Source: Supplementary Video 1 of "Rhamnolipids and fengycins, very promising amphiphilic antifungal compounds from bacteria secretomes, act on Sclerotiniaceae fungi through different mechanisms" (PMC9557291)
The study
The authors treat two plant-pathogenic fungi, Botrytis cinerea and Sclerotinia sclerotiorum, with rhamnolipids or fengycins (lipopeptides from Bacillus subtilis) and compare the effects on growth, hyphal structure, membranes and cell state.

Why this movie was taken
To follow treated hyphae live. It shows S. sclerotiorum strain Ssc51 mycelium in liquid medium with 50 µg/mL fengycins. Single panel, transmitted light on a confocal microscope; no fluorescent marker or dye is mentioned. The paper calls the large rounded bodies on treated hyphae vesicle-like structures, and the compartments inside them vacuoles. The paper describes a time lapse of 5 h, with its figure's time zero 26 h after fengycins were added; whether the file covers exactly that period is not stated. The label gives playback at 100x speed; no clock is printed. Many frames are repeats. Scale bar 10 µm. No untreated control in this file.

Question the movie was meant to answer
Do the vesicle-like structures and their contents change over hours in fengycins, and if so how?

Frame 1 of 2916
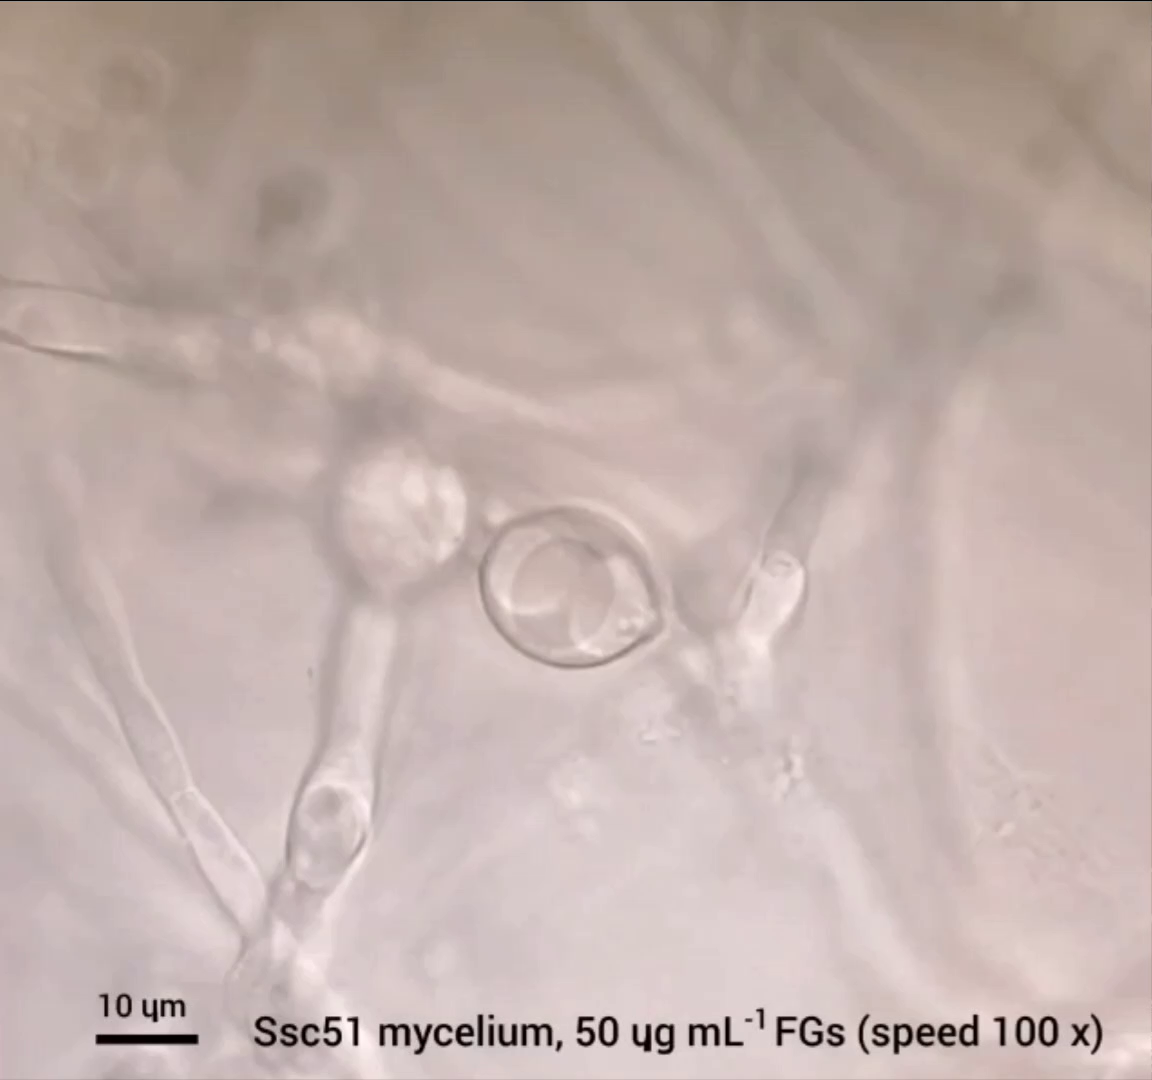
Sclerotinia sclerotiorum grows as branching hyphae: walled tubes, partitioned by perforated septa, that normally extend at their tips. Turgor presses the plasma membrane against the wall, and polarised secretion delivers new membrane and wall to the apex, keeping the tube narrow. Vacuoles store solutes, help balance water, and degrade and recycle cell material. Fengycins are amphiphilic lipopeptides known from other work to insert into and disturb membranes, so the experiment asks how cells already altered by them behave over the following hours.

The mycelium is already abnormal here. Next to hyphae about 5 µm wide sits a vesicle-like structure some 16–18 µm across, its smooth, taut outline suggesting that it still holds internal pressure. A large, clear vacuolar compartment fills much of it, leaving the remaining contents and a few refractile granules toward its pointed end, which may be where it joins a hypha. A neighbouring hypha leads to a second rounded body packed with granular material, and lower down it bulges around an oval vacuole. Local wall weakening, lost polarity or osmotic imbalance could each produce such swelling. With contrast coming only from refractive differences, one frame cannot show whether these cells are alive, and without an untreated control, fengycins remain the probable cause.

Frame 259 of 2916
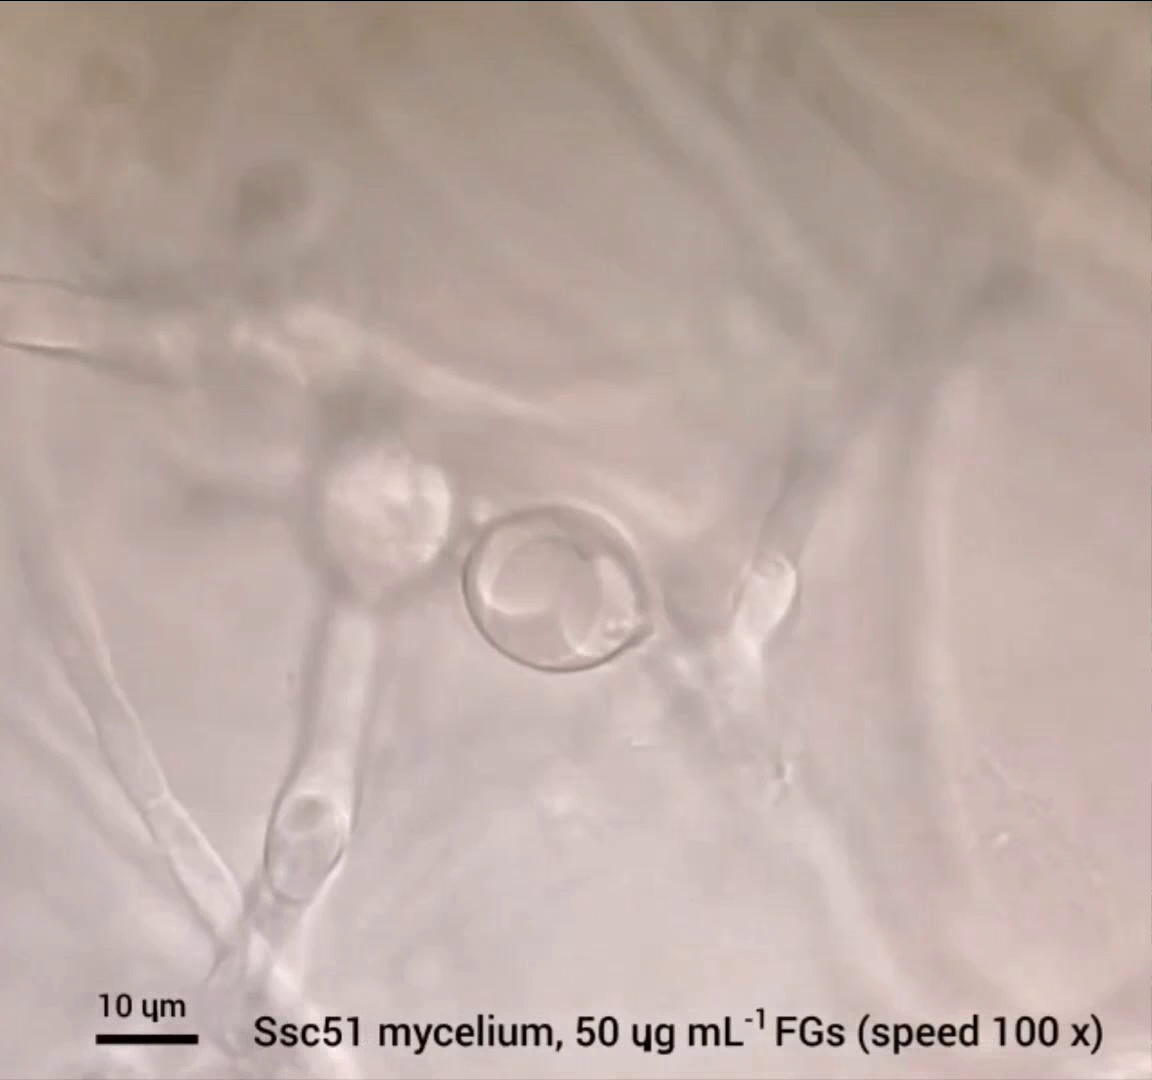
The swollen cells hold a near-steady state over this interval: they are neither bursting nor collapsing, and no hyphal tip visibly advances. The large vesicle-like structure keeps its smooth, taut outline and broad clear vacuole, with the remaining contents still gathered toward the pointed end. It looks slightly larger at the end, but the spacing between neighbouring hyphae increases by a similar few percent, so this is a shift in view and not convincing evidence of swelling.

The granular body stays full, and the nearby hypha still bulges around its oval vacuole. The lasting shapes suggest that wall and membrane forces are roughly balanced for now. Any leak caused by fengycins is therefore probably slow or compensated, since sudden loss of turgor should make the contents shrink or spill. A stiff wall around a dead cell could also keep its shape, however, so stability alone does not show that these cells are alive.

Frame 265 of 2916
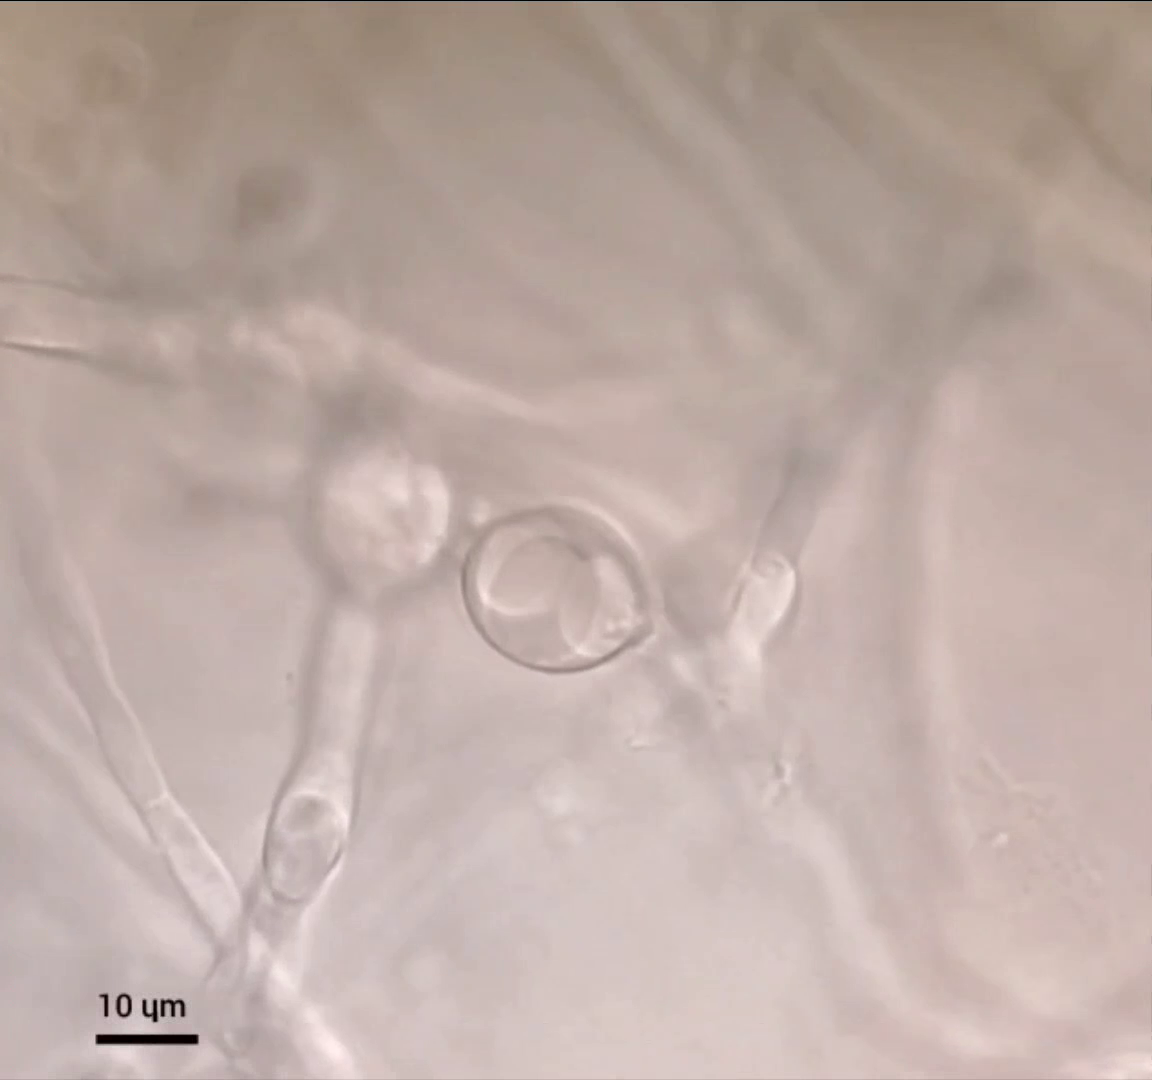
The swollen cells do not visibly change over this short step, probably only tens of seconds of real time at the stated playback speed. The large vesicle-like structure keeps its outline and width, the granular body stays full, and the hypha below still bulges around its oval vacuole. Rapid rupture or loss of turgor is therefore not under way, but a slow change in water balance or membrane permeability would be undetectable over so brief a step.

The curved boundaries inside the large structure read a little more clearly here, probably because the image is sharper. They suggest that a second, smaller rounded compartment lies beside the main vacuole, toward the pointed end where the refractile granules sit. If both are membrane-bound vacuoles, the remaining cytoplasm is probably squeezed into thin layers around and between them, though transmitted light cannot identify those membranes.

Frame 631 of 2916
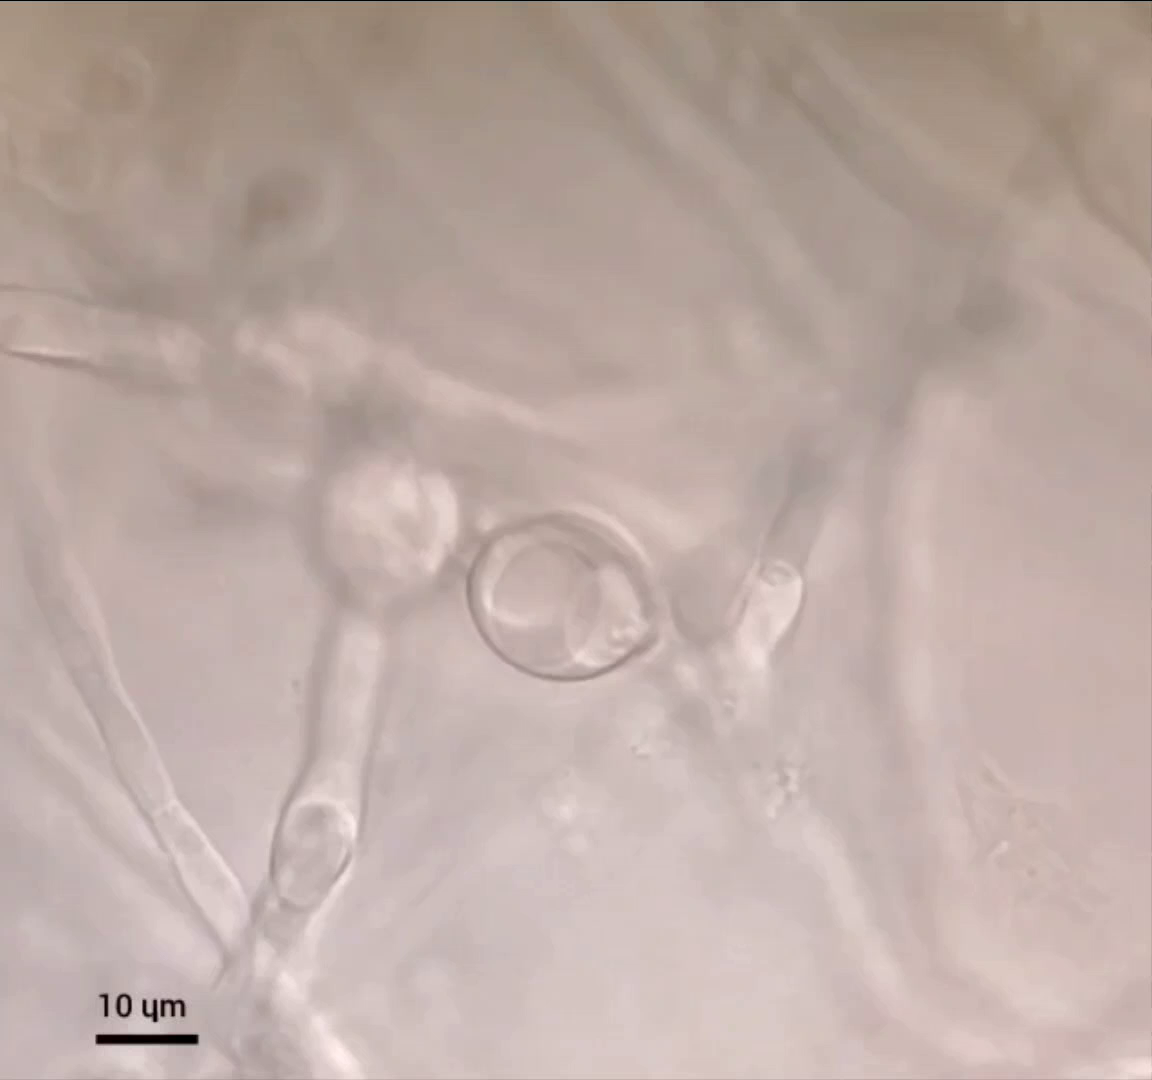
The swollen cells remain in their near-steady state for what is probably some tens of minutes, long enough for a fast leak or continued swelling to show. The large vesicle-like structure keeps its width and pointed end, and small differences in its outline look like a slight change of focus as the whole mycelium drifts together.

Inside it, the boundary between the broad vacuole and the smaller compartment persists, so these compartments have neither visibly fused nor collapsed. The refractile granules stay clustered in the same pocket. In healthy hyphae, vacuoles are often mobile and cytoplasm streams, so this stillness probably reflects weak transport, crowding by the vacuoles or loss of activity. Intact internal boundaries argue against wholesale membrane breakdown, but they do not prove that the cell is alive.

The granular body and the oval vacuole in the lower hypha also hold their form, so neither shows a shift in water balance large enough to see.

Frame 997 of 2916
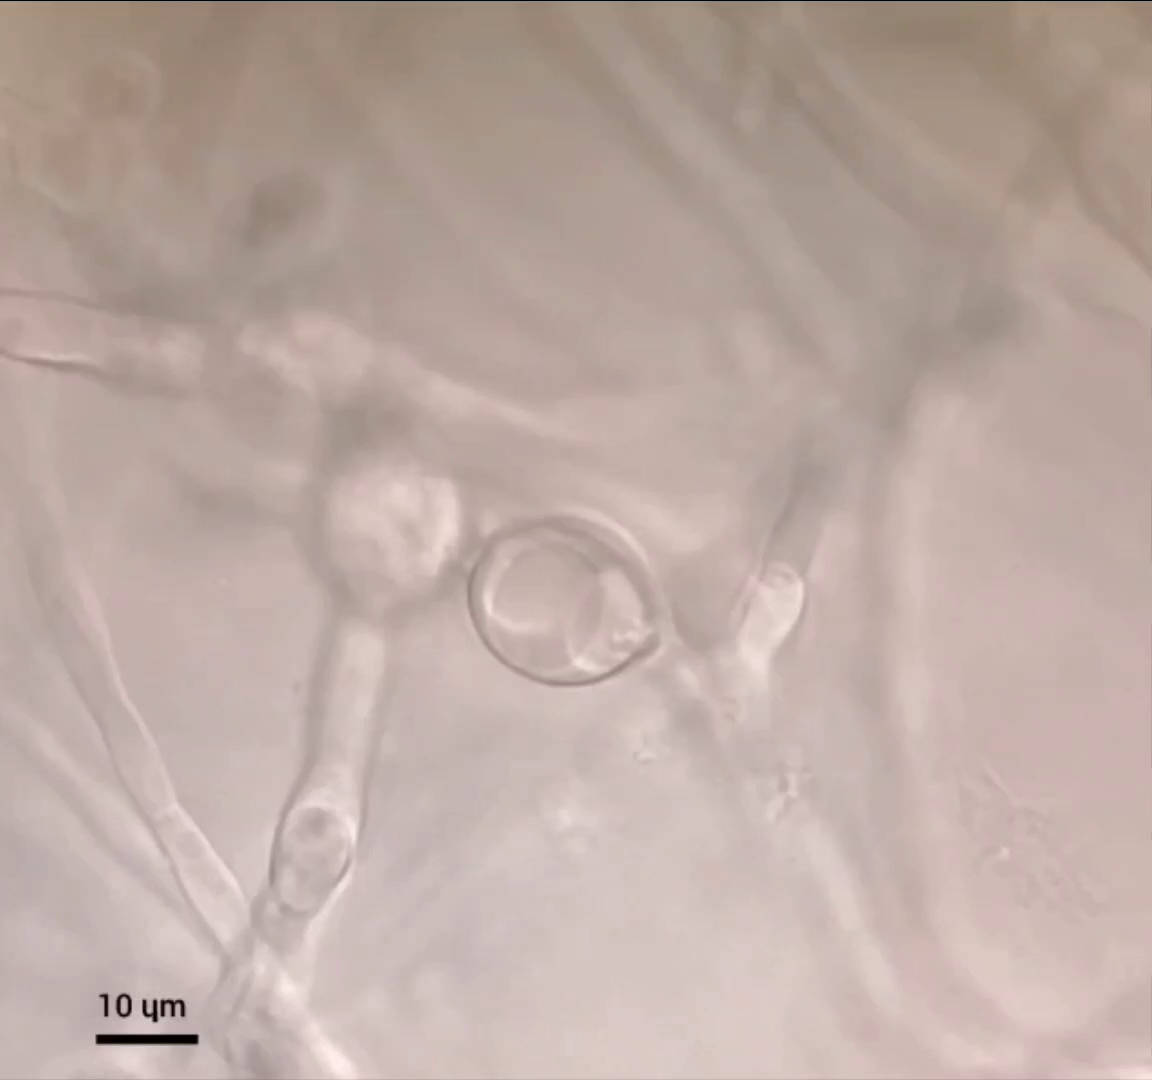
The swollen cells hold their steady state for probably another few tens of minutes, with no burst, collapse or clear tip growth. The large vesicle-like structure changes in width by no more than the drift and focus allow, and the wall between its broad vacuole and the smaller compartment stays in place. Its granules remain in the pocket at the pointed end, shifting only slightly within it. That is too little to separate local jiggling from a change of focus, and it gives no sign of directed streaming.

In the lower hypha, the oval vacuole keeps its outline, and a small rounded body in its upper end, visible since the start, stays in the same place. Vacuoles do round up, fuse or fragment when membrane tension or volume changes, so this constancy gives no sign of a large shift in water balance there. The small oval inclusion in the short hypha beside the large structure persists too. Slow or balanced water exchange remains plausible, as does a dead cell held in shape by its wall.

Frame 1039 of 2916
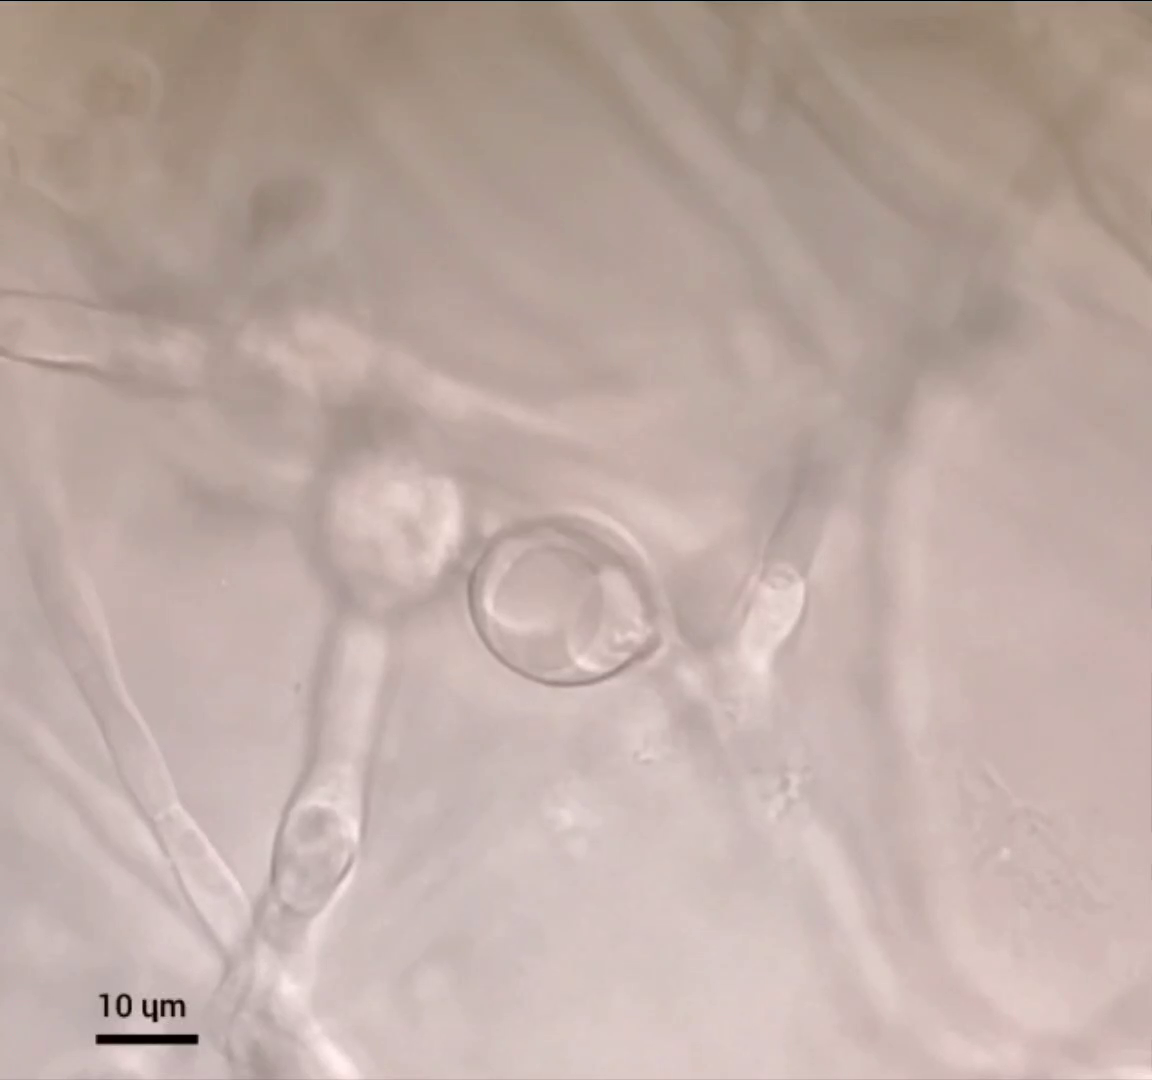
The swollen cells hold their steady state over what is probably only a couple of minutes. The large vesicle-like structure keeps its taut outline, inner partition and clustered granules, and the granular body stays full, so no sudden loss of turgor is under way.

In the lower hypha, the small rounded body inside the upper end of the oval vacuole also stays as it was, separated by a curved boundary from the clearer space below. It shows no convincing movement, fusion or division, so it is a lasting part of this compartment and not something forming now. It could be a smaller vacuole pressed against the larger one, or cytoplasm trapped inside or beside it, as happens in other fungi when vacuoles take up cell material for recycling. Transmitted light cannot separate these possibilities.

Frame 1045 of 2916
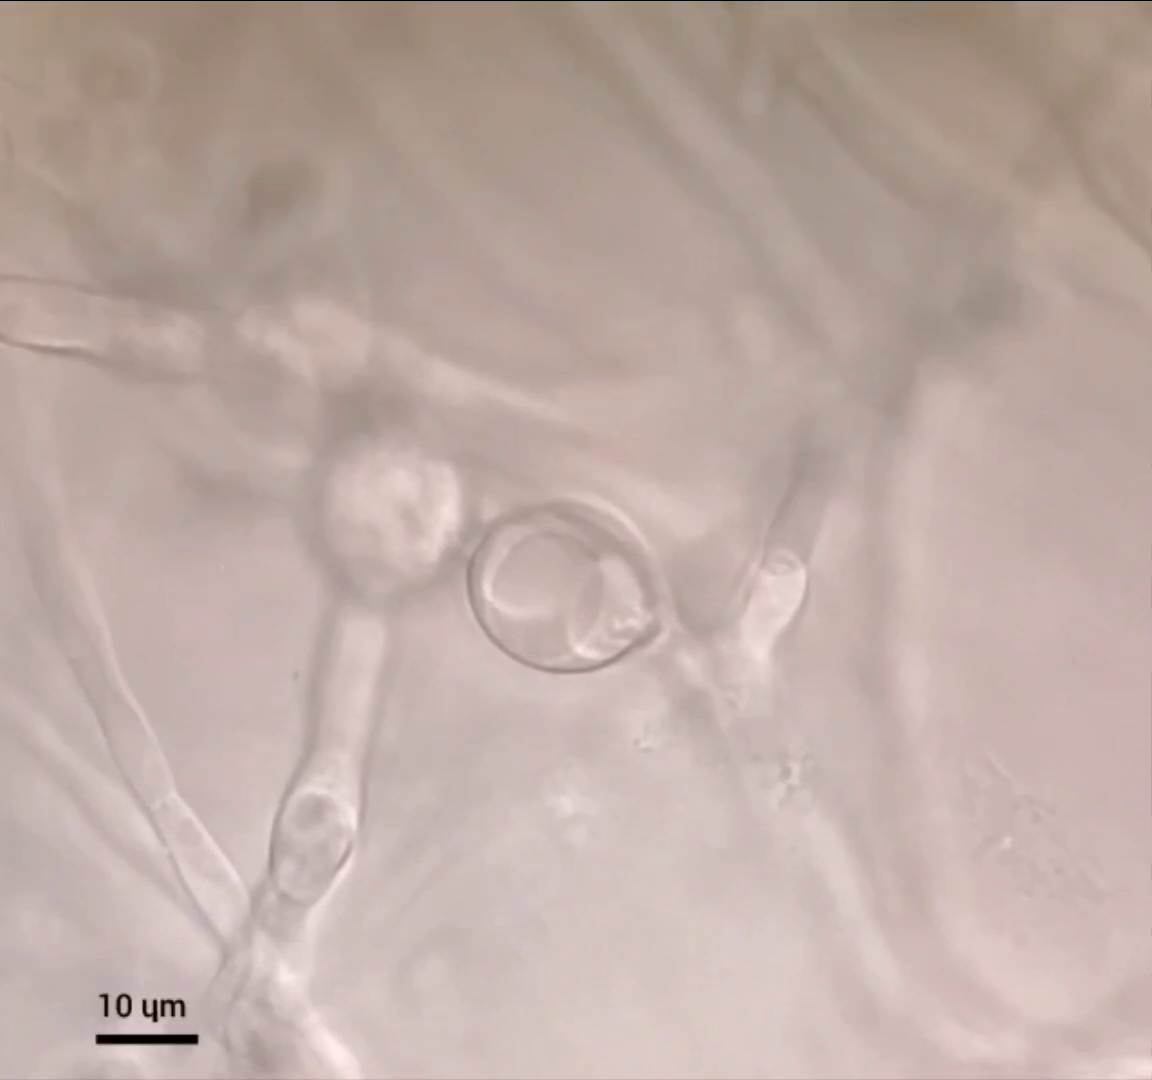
The swollen cells do not visibly change over this short step, probably tens of seconds of real time. The whole mycelium shifts together by a little over 1 µm, with the spacing between the granular body, the large vesicle-like structure and neighbouring hyphae preserved, so this is displacement of the sample or view rather than tip growth or swelling. The large structure keeps its width, its inner partition and its cluster of granules at the pointed end. Nothing here points to vacuole fusion, leakage or a sudden loss of turgor.

In the lower hypha, the small rounded body at the upper end of the oval vacuole moves with the hypha and looks the same before and after. A structure that survives a shift of view like this is more likely a real compartment than a chance of focus, though its identity remains open. Slow osmotic change and cell viability both remain unresolved.

